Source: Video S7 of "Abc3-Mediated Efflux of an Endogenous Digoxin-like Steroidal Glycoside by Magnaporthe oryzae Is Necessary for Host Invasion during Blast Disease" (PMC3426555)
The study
The authors work on the rice blast fungus Magnaporthe oryzae and a mutant lacking one of its ABC transporters. They look for the compound this transporter exports and ask how the compound acts on cells, using the fission yeast Schizosaccharomyces pombe as test cells. They examine ion balance, a translation elongation factor and the actin cytoskeleton.

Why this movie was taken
It is the excess-calcium condition in a set of S. pombe F-actin movies that also includes a solvent control, compound-treated cells and a deletion mutant. The cell is otherwise wild type, treated with 150 mM CaCl2 (the methods give 6 h treatment). F-actin is labelled with GFP, by either GFP-CHD (calponin homology domain of Rng2) or Lifeact-GFP; the paper does not say which here. Single greyscale panel, spinning disk confocal; the methods give z-stacks covering 4.5 µm in 0.5 µm steps, probably shown as projections, every 2 min over 2 h (61 frames). No clock or scale bar is visible; the thin coloured strip at the right edge is unexplained.

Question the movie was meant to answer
How is F-actin arranged in a cell exposed to excess calcium, and does its arrangement, or the cell itself, change over time?

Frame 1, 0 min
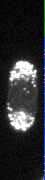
A fission yeast cell grows only at its ends, and actin makes that possible. Arp2/3-branched patches drive endocytosis at the growing tips. Formin For3 builds cables along which myosin V carries secretory vesicles to those tips, while at mitosis formin Cdc12 assembles a ring at the middle that divides the cell. In untreated cells each patch lives well under a minute, so at 2 min intervals the movie can follow where patches gather, but not individual patches. The test here is whether excess external calcium, which the cell must pump out or store in its vacuole to keep cytosolic calcium low, disturbs this arrangement or halts the polarity and division cycle.

At this point the cell is polarised at both ends, the pattern of interphase growth after the second end has switched on. F-actin patches crowd both tips, so densely that the signal merges, and individual spots are clear only at the edges of the caps. Only a few patches lie along the sides and middle, and no ring or septum-like band crosses the cell. Cables are not clearly resolved, but they are much dimmer than patches, so they may still be present. Calcium has therefore not abolished polarity; whether the tips are actually growing needs later frames.

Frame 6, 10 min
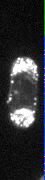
The cell stays polarised at both ends while it keeps remodelling the F-actin there. Patches still crowd both tips and a few come and go along the sides, so endocytosis is probably continuing there, although 2 min spacing cannot follow any one patch.

Filamentous actin now shows alongside the patches. A thin strand runs down from the upper cap at 4 min. By 8 min curved bundles sweep across that cap's inner edge, with fainter strands still there at 10 min. The lower cap gains a dense inner band that tilts and re-forms between frames. These are probably For3 cables or bundles of them, curving across the cell rather than running lengthwise. That need not be a calcium effect, because cables in the solvent-control cells also bend, cross the cell and close into loops. The control caps, however, hold fewer and better separated patches.

The shifting band lies beside a tip, and the middle remains free of a ring, so this does not look like division. The cell shows no clear elongation, but 10 min is too short to rule out slow growth.

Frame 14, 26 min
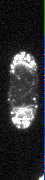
The cell is probably elongating, so excess calcium has not stopped polarised growth. From 10 to 26 min it lengthens by roughly a tenth in successive small steps, a plausible rate for fission yeast. The upper tip moves outward while the lower one stays nearly still. Growth may therefore be faster at the upper end, though slight drift or tilt could bias that reading.

The F-actin at the tips keeps reorganising. Patches become briefly more numerous along both sides at 12 min, then thin out without forming a ring. The upper cap's dense inner band opens and thins to an arc by 26 min, while the lower cap shows curved bundles at 18 min and a filament mesh at 26 min. Thin strands, probably For3 cables, cross the middle obliquely from 20 min, and others run lengthwise along the sides. Cables are thus not confined to transverse arcs behind the tips, although enhanced bundling there remains possible.

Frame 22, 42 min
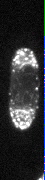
The cell keeps elongating under excess calcium, gaining roughly another twentieth of its length by 42 min. Most of the advance is again at the upper tip, which supports the earlier reading of faster growth there, though drift or tilt could still contribute.

Both tips hold their actin caps while the F-actin within them turns over. The upper cap loses its inner arc by 28 min and opens at its centre by 32 min. It fills in again by 36–40 min, and a thin, curved bundle edges it at 42 min. The lower cap's transverse bundles tilt obliquely at 40 min, then give way to a mesh studded with separate patches. These bundles thus look like repeatedly rebuilt cables rather than permanent structures.

At 42 min patches are more distinct in both caps together. Actin may have become less crowded, but a focus change could look similar, so later frames must show whether this lasts. Patches along the sides vary without gathering into a ring, consistent with continued interphase.

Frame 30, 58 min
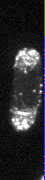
The cell keeps rebuilding the F-actin at both tips, but its elongation has nearly stalled: it gains only about 1–2% in length, within measurement error, after clear gains earlier. Fission yeast normally stop lengthening when they enter mitosis [PMC1444923], but no ring has formed here, so that is a poor fit so far. Calcium may be slowing growth, or drift and tilt may have exaggerated the earlier gains.

The less crowded look of both caps at 42 min lasts: their brightest, merged areas stay well below those of the first half hour. Actin may have thinned, but fading of the reporter under illumination would look much the same. Within that dimmer setting, some upper-cap patches still merge into a dense mass by 52 min, with curved bundles sweeping inward around an actin-poor pocket, perhaps a vacuole or other organelle. The bundles become an arch at 56 min and a loop at 58 min. The lower cap forms a transverse band at 48 min, loses it to a mesh, and has a straighter band at 58 min. A cytokinetic ring would persist, so these are more likely rebuilt cable bundles.

Fine lengthwise strands persist along the sides. By 58 min several patches line one flank, without forming a medial ring.

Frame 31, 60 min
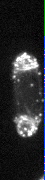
The cell takes down and rebuilds cable bundles at both tips within a single 2 min interval. In the upper cap, the loop gives way to a nearly straight transverse band along the inner edge, backed by dense patches. The lower cap loses most of its straight band, keeping a short oblique remnant, and its F-actin now surrounds an actin-poor centre that holds an isolated patch. That pocket resembles the one seen earlier in the upper cap and may be a vacuole or other organelle excluding actin. Bands that come and go at either end fit rebuilt cables better than a cytokinetic ring.

The row of patches along one flank disperses into fewer, dimmer spots, so it was not early ring assembly, and the middle stays clear. Both tips shift in the same direction while the neighbouring cell stays put, so the cell itself has slid. The lower tip moves about half as far again as the upper, making the cell look about 2% longer. That is a large step for 2 min, so rolling or tilting probably contributes to it and to part of the changed cap pattern.

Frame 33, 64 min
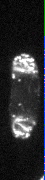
The cell gathers the lower cap's F-actin into a few thick bundles within 4 min. At 60 min patches surround an actin-poor centre. By 62 min fine filaments form a mesh there, with a curved strand along one side. At 64 min a thick oblique bundle crosses the cap, meeting the inner-edge and side bundles near a common point on the cortex. Cables built by For3 have probably been zipped together by crosslinkers, though patches lined up in projection could thicken the bundle. The pocket now looks less like a fixed organelle, unless the bundle passes above or below it.

The upper cap's transverse band persists through all three frames while reversing its tilt, so not every band vanishes within 2 min, as the last note might suggest. It still lies beside a tip, so it is unlikely to be a division ring.

Patches in the middle increase at 62 min, then thin out without forming a ring. The cell shows no measurable elongation, extending the growth pause.

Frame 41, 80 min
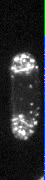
The cell keeps rebuilding cable bundles at both tips and briefly spreads some patches beyond them. In the upper cap, the transverse band breaks into a mesh at 66 min, returns as a broad sheaf by 68–70 min and opens into fine strands with bundles along the edge at 72 min. Parallel transverse bundles at 74 min give way to a loop at 78 min and a nearly straight band at 80 min. This suggests repeated For3 assembly and crosslinking, with no lasting ring.

Patches between the caps rise from about three at 66 min to about eleven at 72 min, then fall back by 74–76 min. Endocytosis may have spread briefly, but patches live so briefly that single snapshots vary widely by chance. Several lie beside the lower cap at 80 min, where patches are also more separated.

Length fluctuates, and the gain of about 2% by 80 min is small. Since 42 min the cell has gained about 6%, only a little over half its earlier rate, so growth has slowed rather than stopped. With retained caps and no ring, the growth stop of mitosis does not fit. Nothing here separates calcium stress from imaging damage as the cause.

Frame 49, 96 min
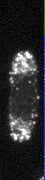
The cell keeps converting cable bundles between forms at both tips, and is elongating somewhat faster again. In the lower cap, the oblique bundle becomes a sheaf fanning from one flank at 82 min and a sharply kinked bundle at 86 min. By 88 min bundles loop around an actin-poor pocket, which breaks into mesh and patches at 90 min. A hooked arc at 94 min gives way to a short thick bundle at 96 min. The upper band also splits, disperses, closes into a loop at 92 min, re-forms at 94 min and loosens again. Such turnover fits For3 cables being repeatedly assembled, crosslinked and severed, probably by cofilin.

Wavy strands along one flank at 86–88 min, and finer ones across the middle at 94 min, suggest slack cables. Patches gather just behind both caps by 96 min, but no ring forms.

The cell gains about 4% in length, spread across the interval, with the lower tip advancing more steadily than the upper. If later frames confirm it, the slow phase was temporary rather than a progressive arrest.

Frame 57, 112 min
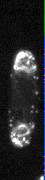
The cell now elongates clearly, lengthening by about 7% in successive steps from 96 to 112 min, about as fast as at any time before. The earlier slow phase was therefore temporary, with no lasting arrest. Most of the advance is now at the lower tip, so the faster-growing end has probably switched, although sliding or tilt could bias this. The lower cap meanwhile carries less F-actin signal than the upper one, so actin cap density alone does not reveal which end grows faster.

The lower cap's short bundle gives way to mesh, then to a transverse band at 102–104 min and separate arcs at 106–110 min. By 112 min cables form a closed oval loop with a finer strand nested inside. Crosslinked cables have probably curled together or wrapped an organelle; its position in a tip argues against a cytokinetic ring. The upper band also loosens at 106 min and re-forms as a strong curved bundle by 108 min. Patches along the sides vary from frame to frame without a trend, and no medial ring appears.

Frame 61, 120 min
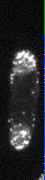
The cell keeps elongating as the movie ends, gaining about 3% since 112 min, mostly at the lower tip. This supports the recent switch in the faster-growing end, though tilt could still bias it.

Cable loops prove short-lived at both tips. The lower cap's oval loop opens into mesh by 114 min. Thin arcs and a transverse bundle form at 118 min, then largely give way to patch clusters and one dense inner clump by 120 min. A fixed organelle wrapped in actin is therefore less likely than curling, crosslinked cables. The upper band loosens into mesh and small loops at 116 min, forms a narrow loop along one flank at 118 min, then spreads into fine transverse strands.

A faint strand crosses near the middle at 114 min without becoming a ring. Over two hours, excess calcium has thus permitted polarity and uneven growth, without division. Curved bundles and loops also occur in the solvent-control cells, so their presence alone cannot be put down to calcium. What differs is where F-actin sits: here it is packed into the two caps, while control interphase cells spread more patches along their sides.

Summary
Fission yeast grows at its tips, where Arp2/3-branched actin patches drive endocytosis and formin-built cables guide secretory vesicles. This cell, under excess calcium, kept patches concentrated at both tips for two hours and never formed a medial ring.

It lengthened by a little over a third (about 37%), unevenly. After no clear gain in the first 10 min it grew by about 3% per 10 min to 42 min, mostly at the upper tip. Growth nearly stalled from 42 to 58 min and stayed slow to 80 min, averaging a little over half the earlier rate. It then quickened to about 4% per 10 min after 96 min, mostly at the lower tip. The slow phase was therefore temporary, with no lasting arrest.

Within the caps, curved bundles, transverse bands, loops and meshes repeatedly replaced one another, often within 2–4 min. These are probably crosslinked For3 cables, though aligned patches can look similar in projection. Patches between the caps varied from about 3 to 12 per frame without a trend. The total signal fell by about a quarter, so the lasting loss of merged, brightest areas in the caps from about 42 min could be reporter fading rather than less actin. Individual patch lifetimes were too short to follow at this frame interval.

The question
F-actin is strongly bipolar: patches crowd both tips, with few along the sides and only faint strands across the middle (0, 42, 60, 96 and 120 min). The overall pattern lasts, while bundles inside the caps change, such as the upper band and open lower cap at 60 min versus denser patch clusters at 120 min. The cell elongates without dividing.

The movie answers the descriptive question clearly for this cell, but only partly shows what calcium does. In the solvent control, interphase cells have sparser caps, more patches along the sides and clear cables through the middle, and they go on to form rings and divide. Dense caps are thus the clearest difference, but one treated cell at one cell-cycle stage cannot establish it. Its place within the 6 h treatment is unknown, and 150 mM CaCl2 is also an osmotic load. Lack of division is not arrest, since the cell may still have been growing towards division length.

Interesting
1. The faster-growing tip apparently switches, and cap brightness does not follow it: the upper cap is no brighter than the lower while it advances, and brighter once the lower advances. Cdc42 or exocyst activity, rather than patch density, may set growth. Active Cdc42 is known to swing between tips over several minutes [PMC7464287]; this change is far slower. Confidence is low to moderate, because the cell slid at 58–60 min and no fixed wall mark could be followed. Test with cell-wall marks and a CRIB–GFP reporter of active Cdc42, with and without calcium.

2. Cables form bands and loops behind the tips. Loops also occur in the solvent control and in the *tef2* deletion, so calcium is not needed for them, although it might alter their number or thickness. Hyperosmotic salt lowers the share of cells with cables through the stress kinase Sty1 [PMC7511234], so osmotic stress might also contribute to the faint middle cables here. Confidence is high that the structures change, low on cause. Compare an osmotically matched salt, the other reporter, then *for3*, fimbrin, cofilin and *sty1* mutants, with faster imaging.

3. The caps deepen by only about a fifth to a third while the actin-poor middle lengthens by about half, so patches mostly follow the moving tips rather than being left behind. This suggests a polarity zone of limited, though not strictly fixed, size. Confidence is moderate, since cap edges are irregular and the signal fades. Measure cap depth against cell length in many cells, including *tea1* mutants and cells with altered Cdc42 regulation.

